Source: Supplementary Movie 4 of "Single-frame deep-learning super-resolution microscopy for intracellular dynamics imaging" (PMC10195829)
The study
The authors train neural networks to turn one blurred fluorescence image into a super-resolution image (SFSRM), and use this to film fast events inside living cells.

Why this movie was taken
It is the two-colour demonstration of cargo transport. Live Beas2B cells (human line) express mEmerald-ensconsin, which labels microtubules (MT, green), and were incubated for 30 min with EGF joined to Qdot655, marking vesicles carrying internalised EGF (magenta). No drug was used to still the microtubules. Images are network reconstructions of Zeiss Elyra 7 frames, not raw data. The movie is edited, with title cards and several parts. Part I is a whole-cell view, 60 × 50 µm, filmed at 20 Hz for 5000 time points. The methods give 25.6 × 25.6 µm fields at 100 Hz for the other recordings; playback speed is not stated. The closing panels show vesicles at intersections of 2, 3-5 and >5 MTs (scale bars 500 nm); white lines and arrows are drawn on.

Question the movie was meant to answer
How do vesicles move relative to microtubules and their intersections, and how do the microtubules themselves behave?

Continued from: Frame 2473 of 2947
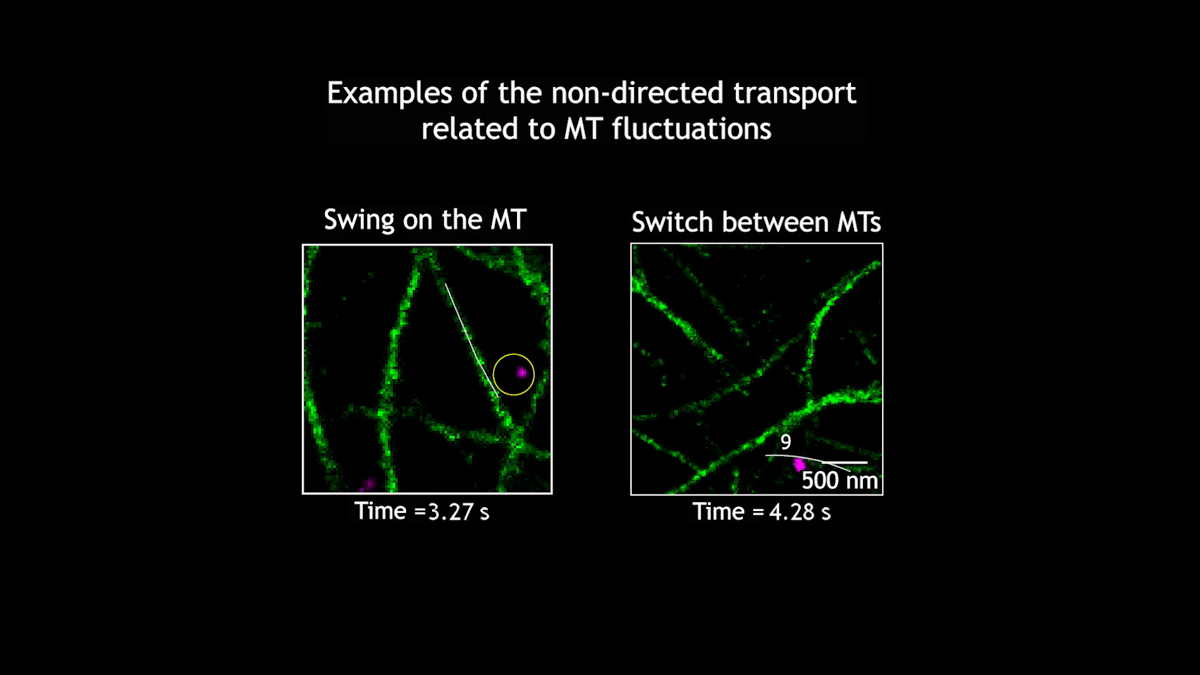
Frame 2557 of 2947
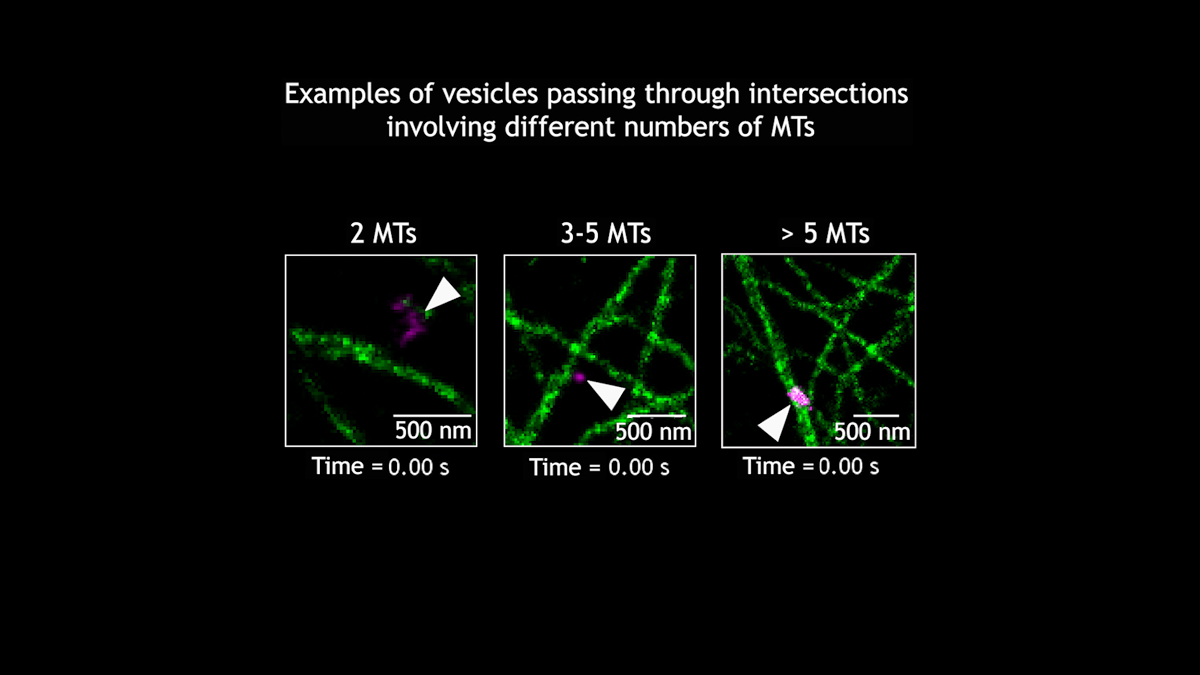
The system is now posed as a test of how many tracks EGF cargo meets at once. Every added microtubule gives its motors another place to bind and its body another obstacle. In reconstituted systems and other cells, cargo at crossings may pass, switch, pause or reverse, depending on motor number and the gap between filaments. All three clocks read 0.00 s, so no passage has been seen.

The starting states differ. In the two-microtubule case, a dim, fragmented signal lies about 0.25 µm from the nearest clear filament, perhaps detached or on a poorly labelled track; no crossing beneath it is obvious. With 3-5 microtubules, a small spot sits between two filaments about 0.25 µm from their crossing. With more than five, brighter cargo overlaps a thick bundle where a thinner filament converges, about 1 µm from the dense mesh. Cargo size or Qdot load could therefore confound any effect of microtubule number.

The switch example ended unchanged, with no clear filament along line 9, so its final capture remains unconfirmed.

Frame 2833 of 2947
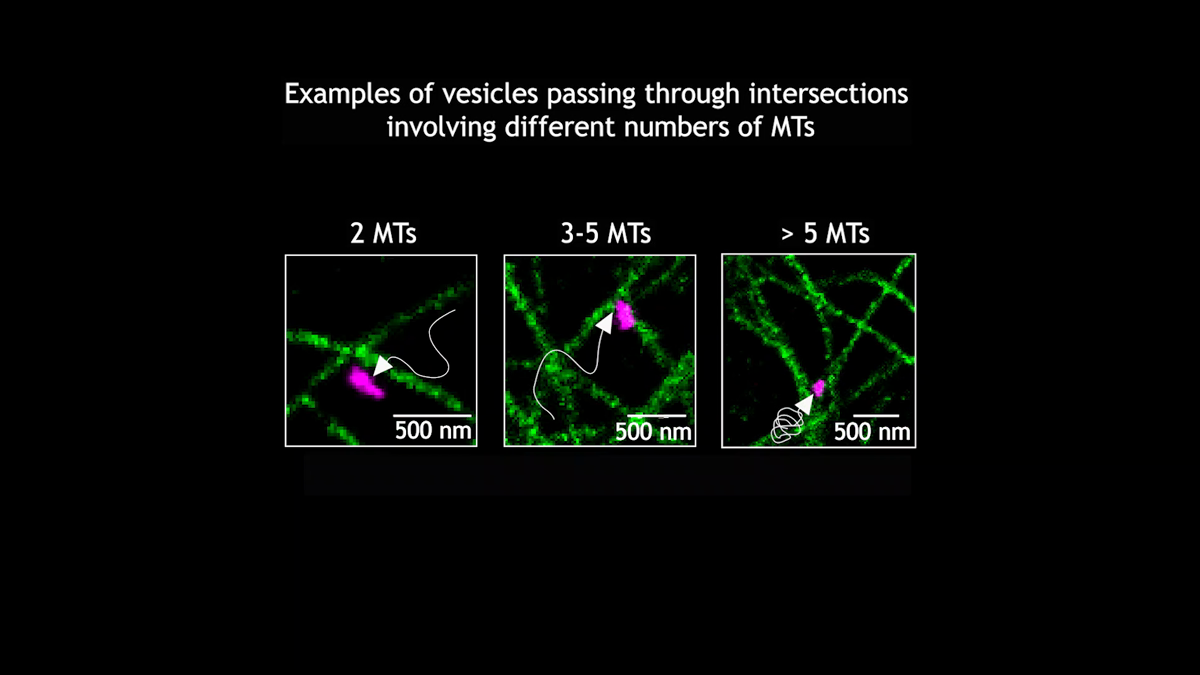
EGF cargo passes more slowly where it meets more microtubules, as expected if each filament adds both a grip for motors and an obstacle. With two, the vesicle reaches the thicker microtubule by about 0.65 s, lingers against it for just over a second, and by 2.2 s has moved about 0.25 µm on, on its far side. With 3-5, it lingers around the crossing until about 6 s, then shifts along another filament, and by 10.1 s is about 0.9 µm from its start. With more than five, it wanders within about 0.4 µm for 24 s, and only at about 25.4 s shifts some 0.4 µm from its starting place onto the diverging filament, where it stays to 27.1 s. Tug-of-war, steric trapping or repeated rebinding could each produce this.

These are three chosen examples, and the drawn paths look schematic; the closing stills repeat moments slightly before the end. The slowest cargo is not larger than the others, so the size confound I raised weakens; early dimness was mostly flicker. A crossing filament in the two-microtubule case does appear, though intermittently. Filaments also shift during the longer waits, so track rearrangement might help release cargo.

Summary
The cell sorts internalised EGF along a crowded microtubule network, where motors pull, tracks move and crossings delay cargo. Ensconsin marks the filaments and Qdot655 the EGF, probably mostly in endosomes. In the whole-cell recording (0-101.9 s), vesicles crept, paused and travelled in opposite directions, while many barely moved. On sparse tracks, one apparently made a round trip within about 75 s, returning at 0.5 µm/s. The largest cargo reversed repeatedly, by 1-1.9 µm each time.

In the sparser region, one cargo covered about 8 µm in just over 40 s, pausing near junctions, while many small spots blinked at fixed sites. Close up, vesicles slipped back, swung from side to side of a filament and met and parted, with excursions near 4 µm/s, too fast for usual motor stepping. Some microtubules held their course for 13 s while loose segments bent and extended within seconds. One vesicle crossed about 4 µm in 3 s, then wandered within 2.5 µm for 10 s. Another moved 0.4 µm while a nearby filament swung 0.5 µm with it. At crossings, cargo left by about 2 s with two microtubules and about 6 s with 3-5, but only after about 25 s with more than five.

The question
The movie answers this partly. Vesicles clearly mix runs, pauses and reversals (frames 553, 1219, 1339 and 1693), and the unstabilised microtubules clearly bend and rearrange beside a steadier framework (frame 2137). Frame 2833 suggests that more microtubules at an intersection mean slower passage, but it rests on one chosen example per class.

Carriage by moving microtubules has one supporting example: in frame 2473's interval cargo and filament moved together for half a second at a nearly constant gap, then parted. The link itself is not visible, and in frame 2137 the wandering cargo lay no closer to filaments than chance. Handover along numbered tracks is plausible for the first seven lines, but blinking and reconstruction flicker broke identity afterwards. No frame shows motors, filament polarity or height.

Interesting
Some vesicles stay near one site in apparently empty gaps, within about 0.1-0.2 µm while flickering (frames 859, 1087 and 1219). They may be tethered to actin, ER or a dim microtubule; EGF at the membrane is also possible. I am fairly sure that they are held, but not of what holds them. Labelling actin, ER and tubulin, with an acid wash to strip surface EGF, would test this.

Stable and loose microtubules coexist within micrometres (frame 2137). The steady ones may be modified or cross-linked, and may carry longer runs. I am fairly sure of the difference in movement, but not of its cause. Live imaging followed by staining for acetylated and tyrosinated tubulin, plus an EB3 marker for growing ends, could link behaviour to filament type.

The largest cargo repeatedly looks like a ring or crescent, but its outline changes within seconds (frames 361 and 553). EGF may line one large endosome, or several small ones may cluster. My confidence is low, because the network could shape it. Raw frames, a membrane marker such as Rab5 or Rab7, and correlative electron microscopy would decide.

